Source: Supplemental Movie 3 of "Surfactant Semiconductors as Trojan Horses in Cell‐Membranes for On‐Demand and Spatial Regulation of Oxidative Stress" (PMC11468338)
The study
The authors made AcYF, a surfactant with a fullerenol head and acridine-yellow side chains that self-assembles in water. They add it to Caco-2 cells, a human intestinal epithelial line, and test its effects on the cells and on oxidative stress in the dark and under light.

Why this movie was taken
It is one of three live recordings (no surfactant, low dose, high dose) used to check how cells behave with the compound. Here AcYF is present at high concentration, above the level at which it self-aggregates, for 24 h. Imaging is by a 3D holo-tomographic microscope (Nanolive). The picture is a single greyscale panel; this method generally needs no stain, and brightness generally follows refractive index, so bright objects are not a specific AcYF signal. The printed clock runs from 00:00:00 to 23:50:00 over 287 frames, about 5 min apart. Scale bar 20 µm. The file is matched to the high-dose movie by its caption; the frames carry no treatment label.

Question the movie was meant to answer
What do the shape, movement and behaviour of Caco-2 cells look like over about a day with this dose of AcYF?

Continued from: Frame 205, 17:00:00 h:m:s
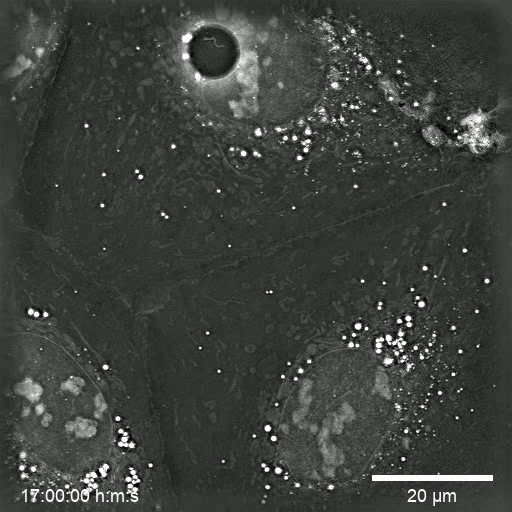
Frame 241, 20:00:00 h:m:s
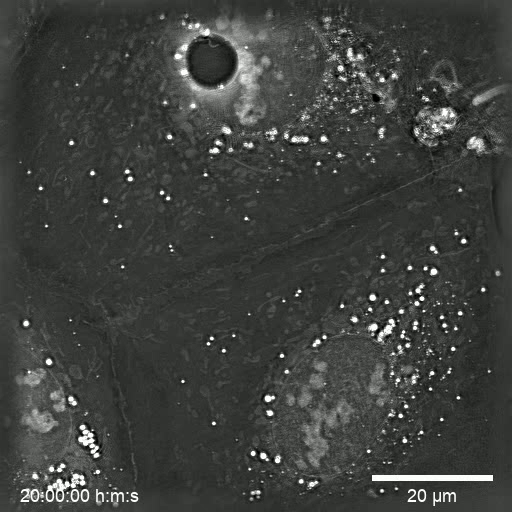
The upper and right-hand cells keep taking ground from the daughters, and the sheet stays flat and connected 20 hours into the recording. The three-way corner and the right-hand cell's margin each advance about 5 µm, and the lower daughter's nucleus retreats roughly 7 µm, while the vacuole and right-hand nucleus move only 1 to 2 µm. This exceeds shared drift and fits continued protrusion plus daughter crawling. The upper daughter has nearly left view, so its fate cannot be followed.

The right-hand nucleus keeps its envelope and patchy nucleolus-like bodies without chromosome condensation, making the mitotic preparation I suggested at 17:00 unlikely. This cell's tight perinuclear lipid-like cluster disperses outward by 18:30, again fitting reversible transport.

The dense clumps, only a few micrometres apart at 17:00, draw together by about 18:40 and merge by 19:30; by 20:00 a compact, rounded mass about 7 µm wide lies closer to the upper nucleus, with a fragment left behind. Surface transport or partial engulfment could explain this, but one slice cannot prove uptake or identify AcYF. The vacuole does not swell.

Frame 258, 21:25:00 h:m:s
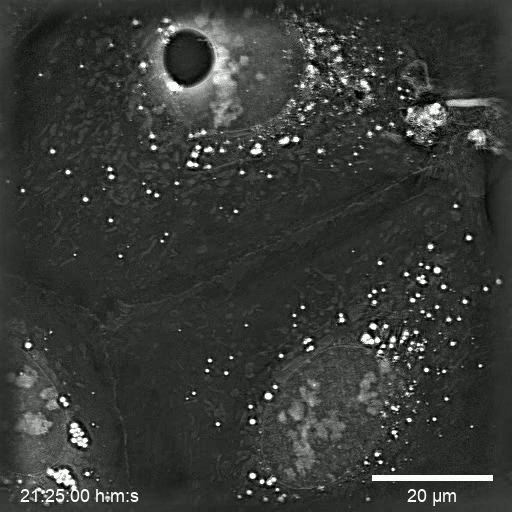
The upper cell now repositions its interior, while the daughters' retreat slows. Its nucleus, vacuole and many scattered lipid-like bodies shift together about 3 to 4 µm away from the dense mass, but the central part of its border with the right-hand cell hardly moves. This exceeds field drift and fits cytoskeletal pulling or cytoplasmic flow. The three-way corner and the lower daughter's nucleus move only about 1 µm, so the re-packing of that border has eased, at least for now.

The vacuole, already slightly oval for hours, lengthens by only about 0.4 µm, to 9.4 by 8.4 µm. So small a change could be traction on its wall or a shift in focus, and it gives no clear sign of filling.

Lipid-like bodies in the lower daughter pack into two tight clusters by 20:30 and stay packed. Those at the right-hand nucleus bunch by 20:40, then partly loosen, fitting reversible transport.

The dense mass stays compact outside the granule field and now abuts the rod, giving no added evidence of uptake. Both large nuclei remain in interphase, and no cell rounds or blebs.

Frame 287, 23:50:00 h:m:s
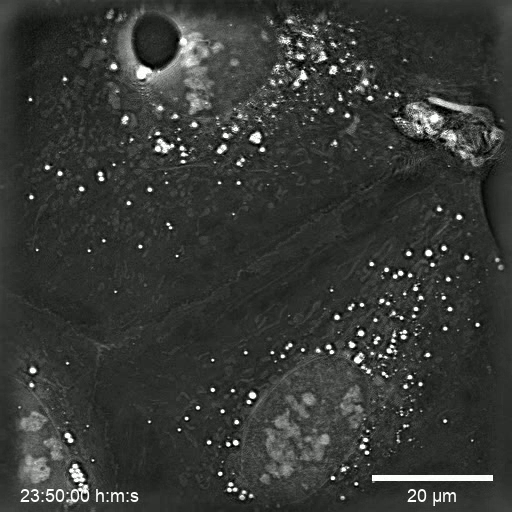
By the end of the day the cells are still crawling and remodelling, and the lull at 21:25 was only a pause. The lower daughter's nucleus retreats a further 7 µm, while the three-way corner follows by about 4 µm. The upper cell's vacuole and nucleus travel about 5 to 6 µm, and the right-hand nucleus nearly 4 µm. The dense mass barely moves, so this is not simply field drift. The right-hand cell's outer margin forms a clearer concave edge beside a widening gap, probably contractile retraction between anchored points.

That cell's lipid-like bodies spread from the nucleus along its long axis, fitting cytoskeletal transport. Its nucleolus-like bodies regain sharper edges, further weakening the 17:00 idea of mitotic preparation. The vacuole draws out to about 9.6 by 8.1 µm while its outlined area hardly changes, so the moving cell probably deforms it rather than fills it.

By 23:25 the dense mass and its outer fragment join, with the rod folded alongside; uptake and AcYF identity remain unproven.

No visible cell rounds or blebs at the end, and one completed chromosome segregation. This argues against gross toxicity here, but subtler effects need the untreated comparison.

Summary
Caco-2 cells hold together as a sheet by adhering to one another while crawling, dividing and re-packing their borders. Three flat interphase cells with thread-like mitochondria and perinuclear lipid-like granules start the movie. The left-hand cell enters mitosis: separate condensed chromosomes appear by 04:25, a plate forms by 05:00, sister sets separate by 05:15, and a furrow cuts in from the free side by 05:25. A few small blebs appear in metaphase, a larger crop comes with the furrow, and they subside as the daughters re-spread along retraction fibres, probably by actin protrusion and renewed adhesion. Both are flat, with re-forming nuclei, by about 07:15, although abscission itself was never seen. Afterwards the daughters move outward and the upper and right-hand cells take the ground they leave; the upper daughter has nearly left view by 20:00. Dark clefts open and close, ending mostly as fine lines. Lipid-like bodies repeatedly cluster and disperse, probably by motor-driven transport. The upper cell's vacuole moves and slowly becomes more oval at near-constant outlined area. No visible cell is dying at 23:50.

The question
The movie answers partly. Over the day these cells stay spread, motile and connected (00:00, 12:45, 23:50), and one completes chromosome segregation and re-spreads (04:25 to 07:15). Rounding and blebbing occur only with that division. Mitochondrial threads persist beside rounded profiles, without clear progressive fragmentation. The untreated recording lasts only 3 h 20 min, but a cell at its edge rounds from about 00:50 and is flat again by about 02:30, a comparable course, and its nuclei shift up to about 2.5 µm per hour. Here nuclei or the vacuole beside one move about 1 to 3 µm per hour, drift included. This argues against gross toxicity, arrested movement or a general mitotic block in this field, and agrees with the authors' caption of unaffected morphology and motility. It cannot exclude slower growth, subtle oxidative stress or altered barrier function: few cells are followed, the upper daughter leaves view, and the fields differ in crowding and display contrast. The treated cells hold more compact, strongly refracting bodies than the untreated ones; lipid or AcYF-loaded vesicles could explain this, as could field or culture differences. AcYF itself cannot be identified, so neither uptake nor the dose actually reaching each cell is shown, and the light conditions are not stated.

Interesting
1. The furrow closed almost entirely from the free side, ending beside the neighbours (05:25 to 05:35). Cell contacts may anchor that cortex and preserve sheet continuity. The asymmetry is clear in this one division; the cause is a guess, since furrows can also close one-sidedly without neighbours, as in the worm zygote (PMC12013513). Imaging myosin and E-cadherin while weakening junctions would test it.

2. The upper cell kept a watery, roughly 8 to 9 µm vacuole beside its nucleus all day. It could be a swollen endosome or an intracellular apical compartment; similar compartments, lined by microvilli in MDCK cells, form in Caco-2 sheets when calcium is removed (PMC13547361). Its persistence is certain, its identity is not, and it predates the first frame. No clear counterpart appears in the sampled untreated or low-dose frames, but one vacuole cannot be tied to AcYF. Staining for actin, villin and LAMP1, a fluid-phase tracer, and counts in untreated cells would help.

3. The daughters retreated and the undivided neighbours advanced for over 12 hours (about 08:20 to 23:50). The lower daughter's nucleus and the right-hand nucleus moved from about 34 to 48 µm apart by 14:25, so drift of the field cannot explain it. The daughters may simply crawl toward space that was open after the division, or recently divided cells may have weaker adhesion and be pushed. I am confident of the displacement, but not of the cause. Tracking many divisions with traction-force microscopy, with and without AcYF, would test it.

